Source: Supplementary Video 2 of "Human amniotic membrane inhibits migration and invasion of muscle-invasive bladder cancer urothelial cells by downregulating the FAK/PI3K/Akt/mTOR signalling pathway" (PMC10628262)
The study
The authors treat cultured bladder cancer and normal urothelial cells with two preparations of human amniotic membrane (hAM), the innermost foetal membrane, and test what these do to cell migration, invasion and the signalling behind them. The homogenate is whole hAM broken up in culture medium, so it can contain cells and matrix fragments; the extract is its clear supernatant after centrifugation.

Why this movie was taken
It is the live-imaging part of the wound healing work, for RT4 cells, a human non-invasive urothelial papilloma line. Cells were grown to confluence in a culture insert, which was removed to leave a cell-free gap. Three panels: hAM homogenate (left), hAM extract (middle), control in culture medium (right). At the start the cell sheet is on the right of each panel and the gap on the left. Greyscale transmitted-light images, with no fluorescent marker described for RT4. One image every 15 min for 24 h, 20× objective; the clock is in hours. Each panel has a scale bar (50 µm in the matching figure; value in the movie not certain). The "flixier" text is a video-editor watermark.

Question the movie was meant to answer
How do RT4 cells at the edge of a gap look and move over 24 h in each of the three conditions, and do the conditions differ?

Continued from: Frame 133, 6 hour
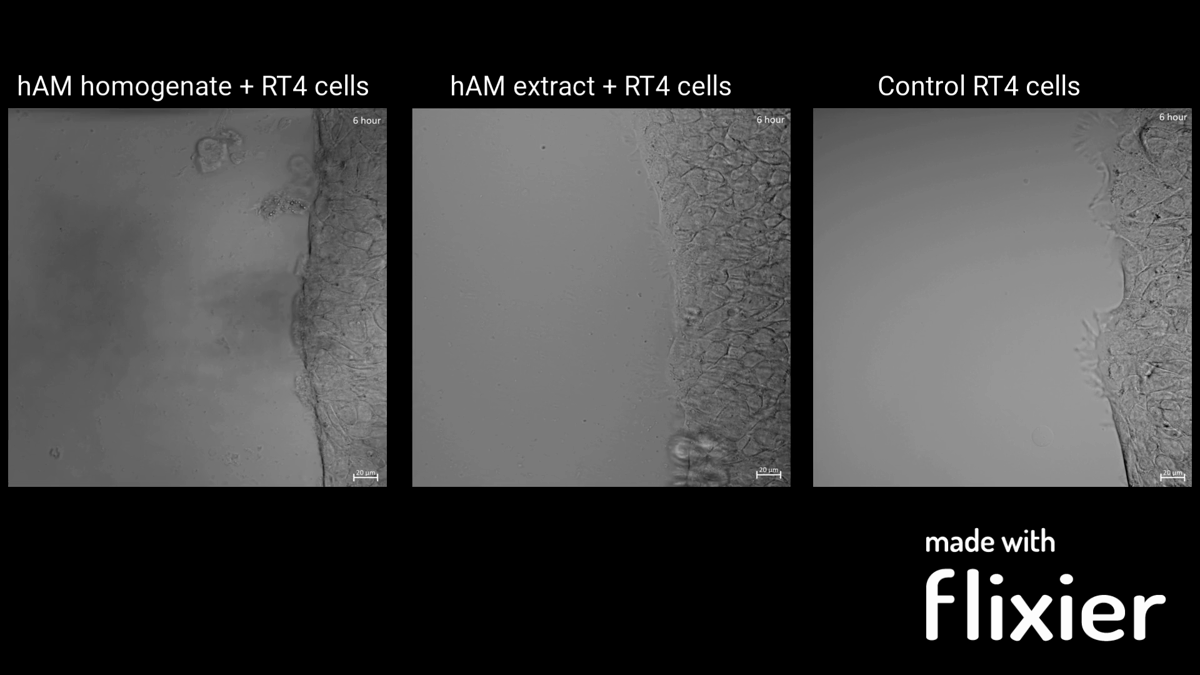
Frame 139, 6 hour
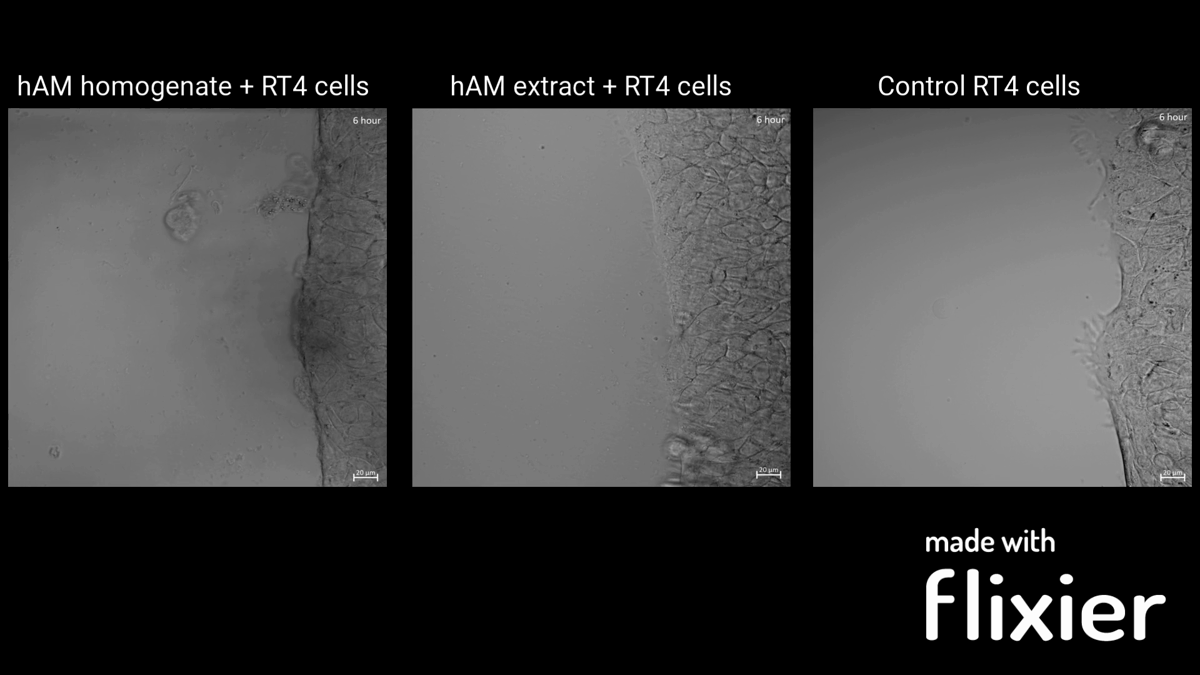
The extract-treated RT4 cells make the main advance, with the upper border moving several micrometres further into the gap relative to the fixed speck. Its thin margin remains continuous and cell outlines stay joined behind it, consistent with leaders spreading while cadherin junctions carry followers along. The lower border gains less, where rounded cells still sit.

Control cells largely hold the ground they gained. Both fans persist with little new reach, and the arc between them and the taut lowest stretch barely move, suggesting a pause while adhesions mature or tension builds. Within the upper sheet, a cell that had been drawing up its outline is now a bright rounded body of two lobes. It arose in place rather than drifting in, so division is likelier than a loose cell.

The homogenate-treated border remains level with the fixed gap-floor body, while its granular clump and attached bodies hold. The lobed body has drifted away from the border. Retention is therefore selective: nearness alone does not secure material to the sheet.

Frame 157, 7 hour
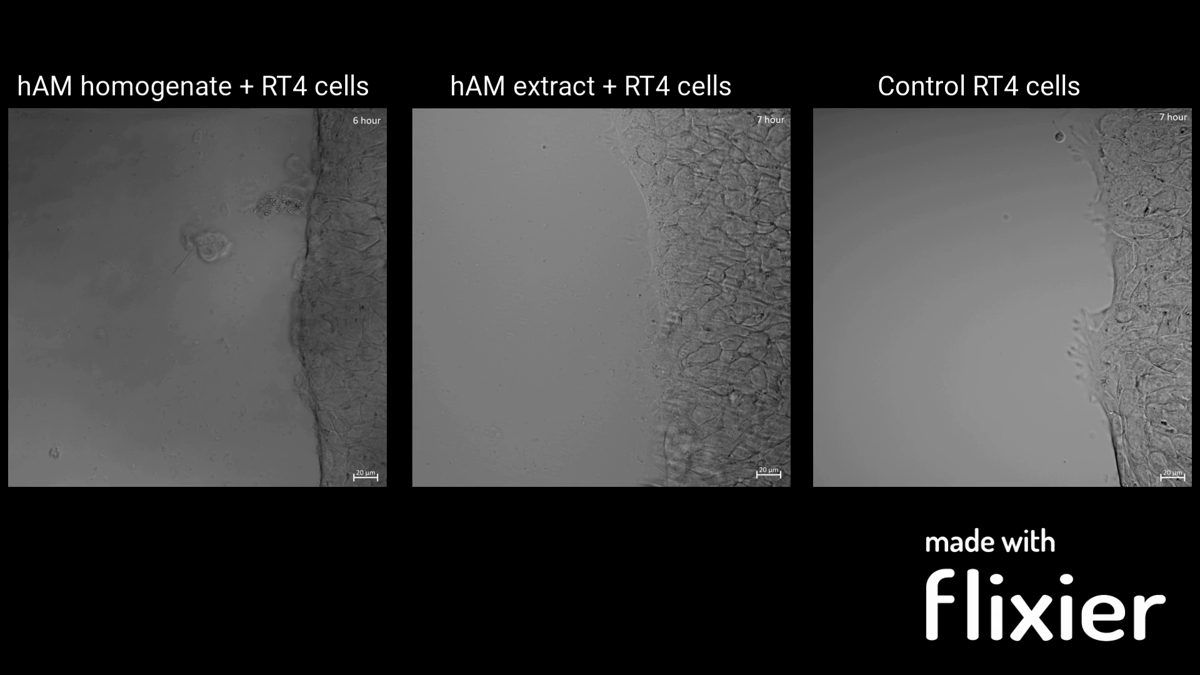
The extract-treated RT4 sheet keeps advancing, and now its lower half catches up: relative to the fixed speck in the gap, most of the border gains roughly 10–12 µm, making the front straighter. Its thin, low margin stays continuous with joined cells behind it, which fits spreading coupled through junctions. The lower rounded cells largely clear, leaving a blurred remnant over visible sheet. Most probably detach, but one at the margin visibly flattens back into the border, as a cell does when it respreads.

Control cells resume moving after their brief pause. The lower fan reaches further and cell layer fills the upper flank of the arc, shortening it, so neighbours appear to be recruited from the side. The taut lowest stretch also shifts by a few micrometres. The two-lobed body in the upper sheet has gone: one lobe flattened first, then the other, leaving flat, joined cells in its place within half an hour. This sequence fits daughters respreading after division, though no chromosome marker confirms it.

The homogenate-treated border stays level with the fixed body, and its attached clump holds. The lobed body wanders back and forth without sticking, confirming that it is free in the medium.

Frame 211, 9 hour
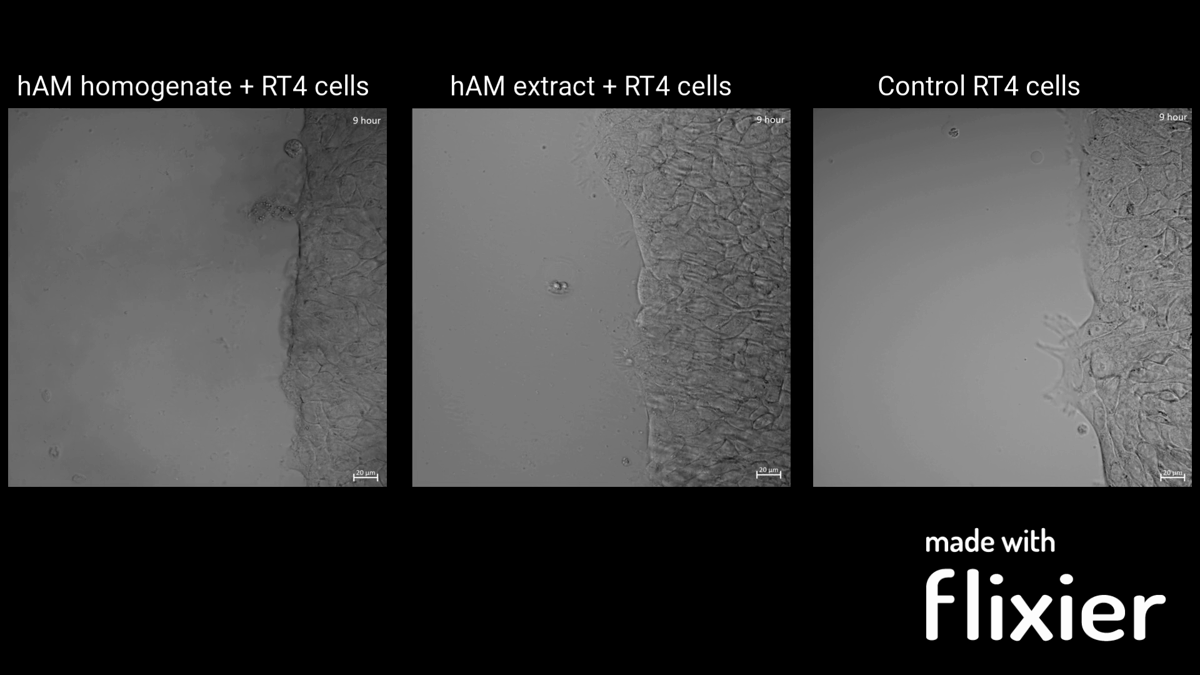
The homogenate-treated RT4 cells have now begun real sheet migration, from about 7.5 hours. Measured against the fixed gap-floor body, the border gains roughly 5–20 µm: least at the bulge carrying attached bodies, most on the lower flank, where thin cells with visible outlines spread beyond the old dark edge. The granular clump travels outward with the border, so it is held by the cells rather than by the gap floor. A new round, granular body docks at the uppermost border. Slower build-up of protrusion or new adhesions could explain the late start. The lobed body drifts away without sticking.

Extract-treated cells still gain most, roughly 15–30 µm, with fine irregular protrusions along the uppermost edge. A smooth convex bulge appears midway late in the interval. The lower remnant clears without visible spreading, favouring detachment.

Control cells fill most of the arc, making the upper front straighter, while the lower fan lengthens into branched fingers. Cell outlines converge behind it, suggesting that leader traction is stretching followers. Near the upper border a cell rounds up, becomes two unequal balls 15 minutes later, then flattens into two adjoining cells, almost certainly a division.

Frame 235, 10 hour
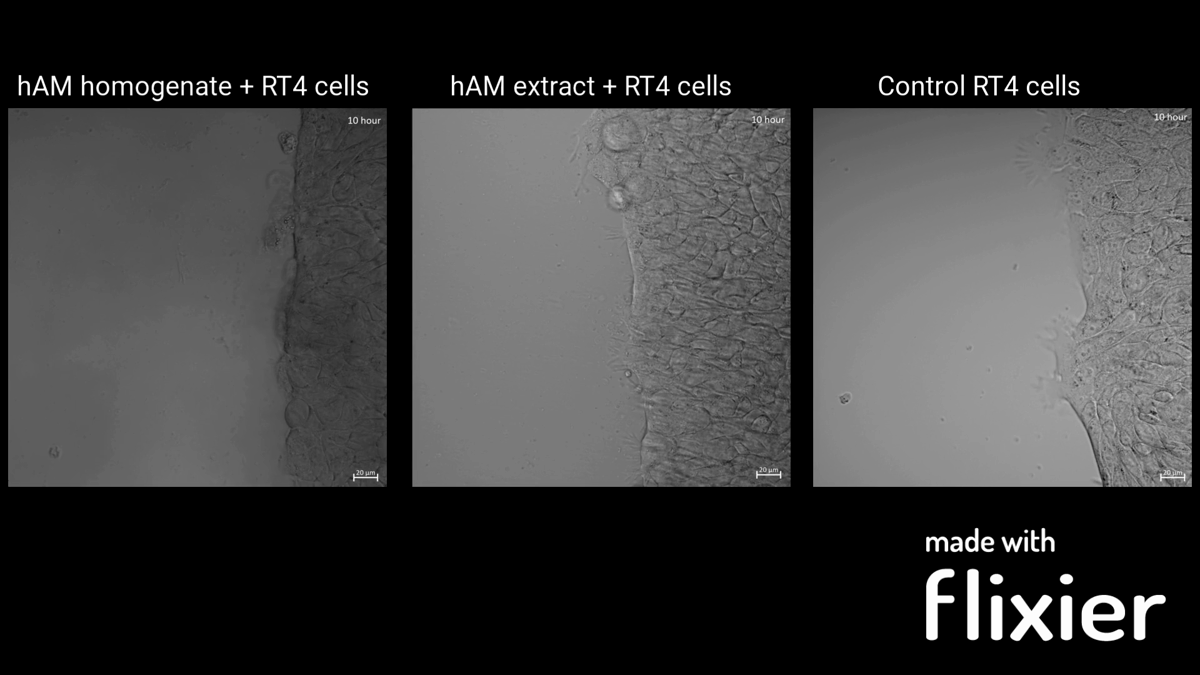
Extract-treated RT4 cells are dividing at the border while the front advances a further 5–10 µm. The midway bulge rounds into a ball, constricts into two lobes, becomes two equal domes side by side along the edge, then flattens, all within an hour. A cell lower down follows the same course in about 45 minutes, and two more round up at the upper fringe. Bulging, a central furrow and paired respreading are the shape changes of mitosis; simple blebs would not give matched pairs. In other epithelial cells, daughters likewise respread into the mother's footprint (PMC7614879). Chromosomes are unlabelled, so this rests on shape.

The control sheet is shifting leadership between its protrusive groups. Its upper border extends a new finger-like fan well beyond the edge, and the smooth arc below moves outward, while the lower fan loses its long fingers as cell layer fills in behind. Such turnover fits leaders withdrawing weakly adherent protrusions as neighbours extend new ones. The lowest stretch stays taut.

The homogenate-treated border gains a few micrometres. Late on, the granular clump folds against the sheet while its base stays in place, confirming attachment at that end only. A rounded cell also appears on the lower flank.

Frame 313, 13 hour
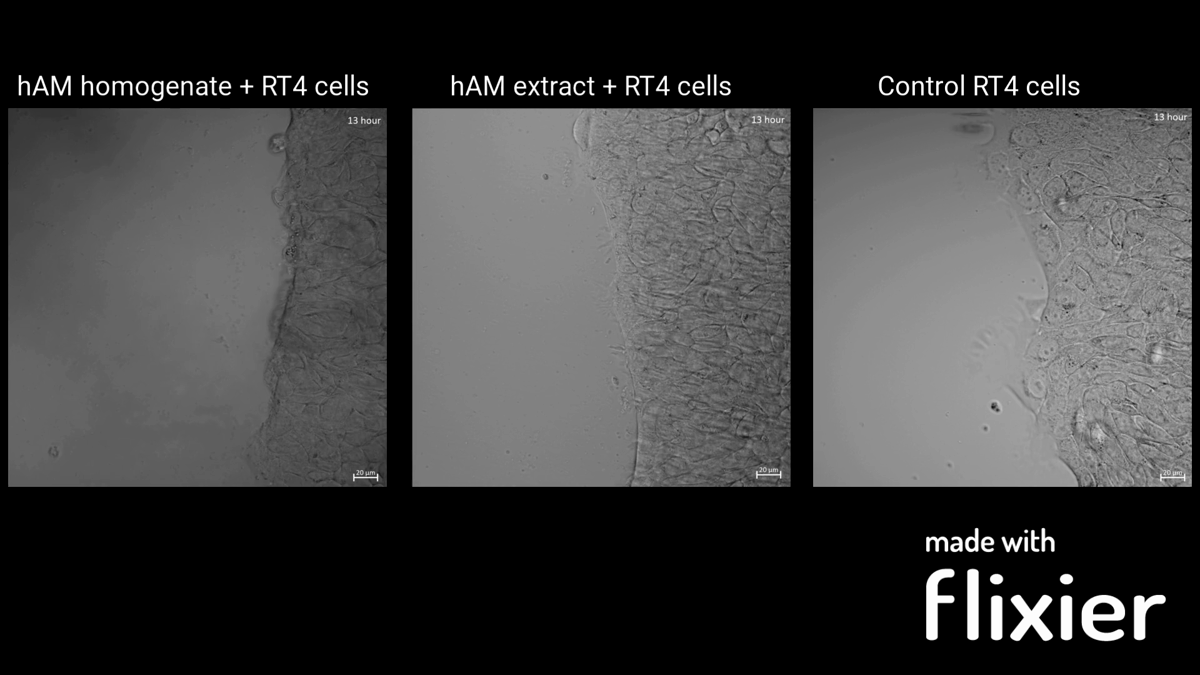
The control RT4 sheet now migrates fastest. Its upper border and smooth arc gain roughly 30–45 µm, with somewhat smaller gains around the lower fan. Cell layer follows the protrusions, so traction is reaching followers through junctions. The lowest stretch also yields after a border cell there rounds up and spreads again. Late in the interval another cell within the lower sheet rounds and becomes two bright bodies, probably a division.

Extract-treated cells slow to roughly 10 µm, with no part far ahead. Cells at the upper fringe keep dividing: a ball becomes two lobes and flattens within half an hour around 11.5 hours. Then a new bulge rounds up, shows two lobes and ends as a flattening cap at 13 hours. Division therefore continues while advance slows, so adding cells does not by itself push the front forward.

Homogenate-treated cells resume migration mainly along the lower flank, which spreads about 20 µm against the fixed body; the upper border gains only a few. The granular clump draws back and compacts into a small body at the border, perhaps through cell traction or disintegration.

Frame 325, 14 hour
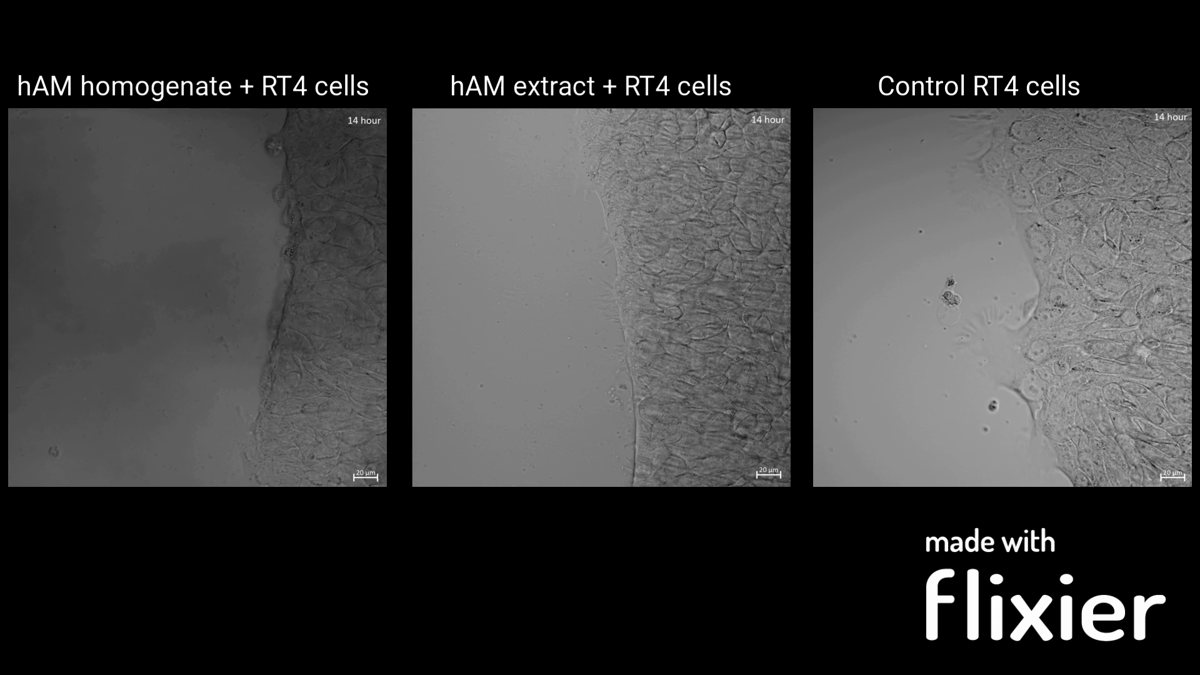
The control RT4 cells keep the lead, advancing roughly 5–10 µm in this half hour. The arc below the upper fan moves outward while a dark particle in the gap stays in place, so this is migration rather than drift. Fine processes fan out again at the uppermost border as a floating body clears. Around the lower fan, a pointed protrusion reaches outward and a taut concave margin forms below it, suggesting traction concentrated at a few anchored points. The two bright bodies in the lower sheet flatten in place, as daughters do when they respread. Another bright body deeper in the sheet stays bright while changing position, so it is more likely a loose or extruded cell.

Extract-treated cells barely advance. The cap left by the dividing cell at their upper border flattens within 15 minutes, leaving a thin margin with fine spikes, which fits daughters respreading.

The homogenate-treated sheet gains at most several micrometres on its lower flank. Higher up, the attached bodies and compacted clump remain at the border, with little movement. Unequal advance could reflect local obstruction, but that is a guess.

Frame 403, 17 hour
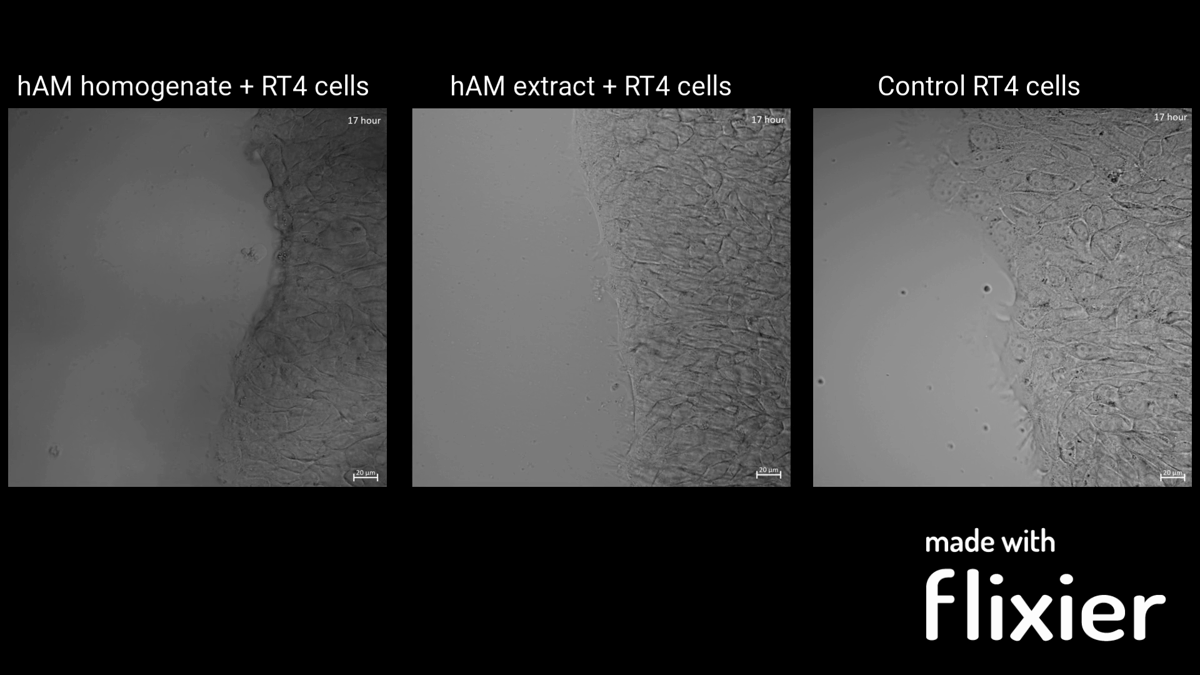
The control RT4 cells again make the largest advance by turning protrusions into occupied ground. Their upper border first throws out a broad fan of fingers, then large, thin cells with clear nuclei fill the space behind, gaining roughly 35–45 µm. The lower fan does the reverse: its fingers fall back while neighbouring cells close up and the concave margin below fills, so traction is spreading beyond a few anchored leaders. Followers there lie elongated toward the gap, as junctional pulling would produce.

The homogenate-treated sheet now clearly moves on both sides of its attached material: roughly 20 µm on the lower flank, and about 15 µm at the top late on, relative to the fixed body. The segment carrying the clump lags, leaving an inward curve. This strengthens my guess of local obstruction, although tethering is possible. A granular body settles just ahead and holds still, probably stuck to the gap floor.

Extract-treated cells gain only several micrometres, mainly where the lowest taut edge starts spreading.

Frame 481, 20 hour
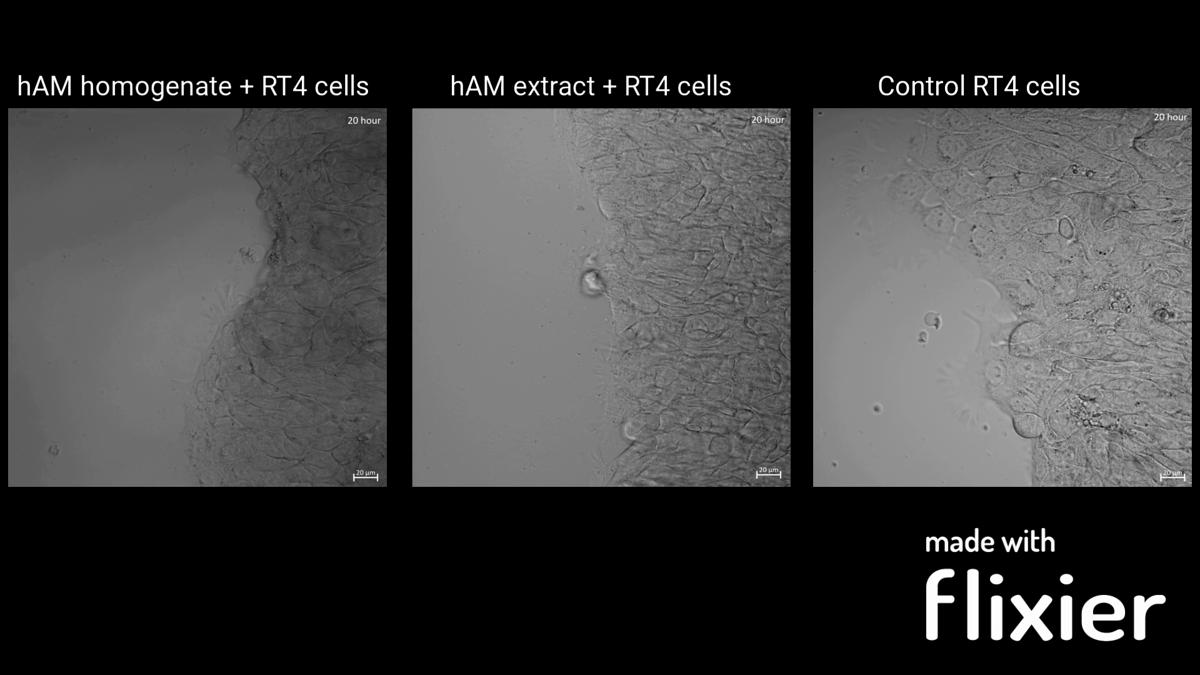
The homogenate-treated RT4 cells now migrate about as strongly as the control. Their lower flank gains roughly 25–30 µm while specks on the gap floor and the settled granular body stay still, and cells behind it lie elongated toward the gap. A fan of finger-like protrusions opens where this flank meets the lagging segment, so actin-driven leaders may now be forming beside the attached material. The clump-bearing segment moves much less, deepening the inward curve and fitting local obstruction or tethering.

Control cells advance about 25–35 µm along the upper border, where large, thin cells fill ground behind the fan; the lower border gains less but extends new fine processes. A large clear sphere swells at the border, then a similar one floats in the gap with a granular body, suggesting a ballooning, detached cell.

Extract-treated cells creep forward by roughly 5–15 µm. One border cell turns dark and textured, contracts into a spiky shape with a long tail, then rounds into a refractile ball just outside. It changed in place, so a dying, extruded cell is likelier than captured debris. Nearby, a border cell bulges, rounds, splits into two lobes and flattens within an hour, another division.

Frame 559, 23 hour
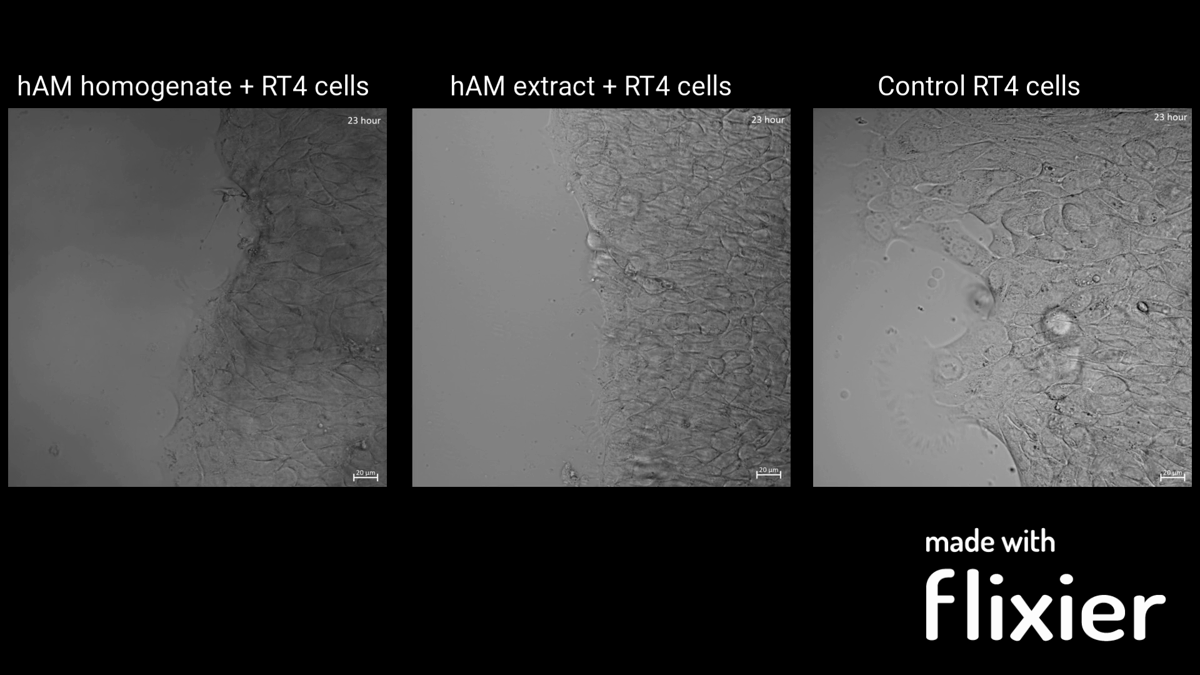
Control RT4 cells now advance through two protrusive lobes, gaining roughly 30–45 µm in the upper one. The lower lobe reopens a broad fan of fingers, then a large, thin cell with a visible nucleus spreads behind it. Cells round up between and below the lobes: one at the lower margin becomes two and flattens within 45 minutes, a probable division, and others clear from a sharp cleft. Late on, a clear hole opens inside the upper sheet beside a two-lobed cell, so junctions there briefly give way. One round, refractile cell behind the cleft stays round.

Homogenate-treated cells gain about 20 µm on both flanks. Their clump-bearing segment advances roughly 10–15 µm to meet the stationary granular body, so any obstruction or tethering is only partial. New bodies at the upper border become a spiky, thread-bearing mass that stays put, possibly a collapsing cell or retained matrix.

Extract-treated cells creep by roughly 5–15 µm. Their refractile ball persists beside the border. Lower down a cell rounds, shows two lobes and flattens within 45 minutes, almost certainly dividing. Another rounds just above the ball, making a second lobe there.

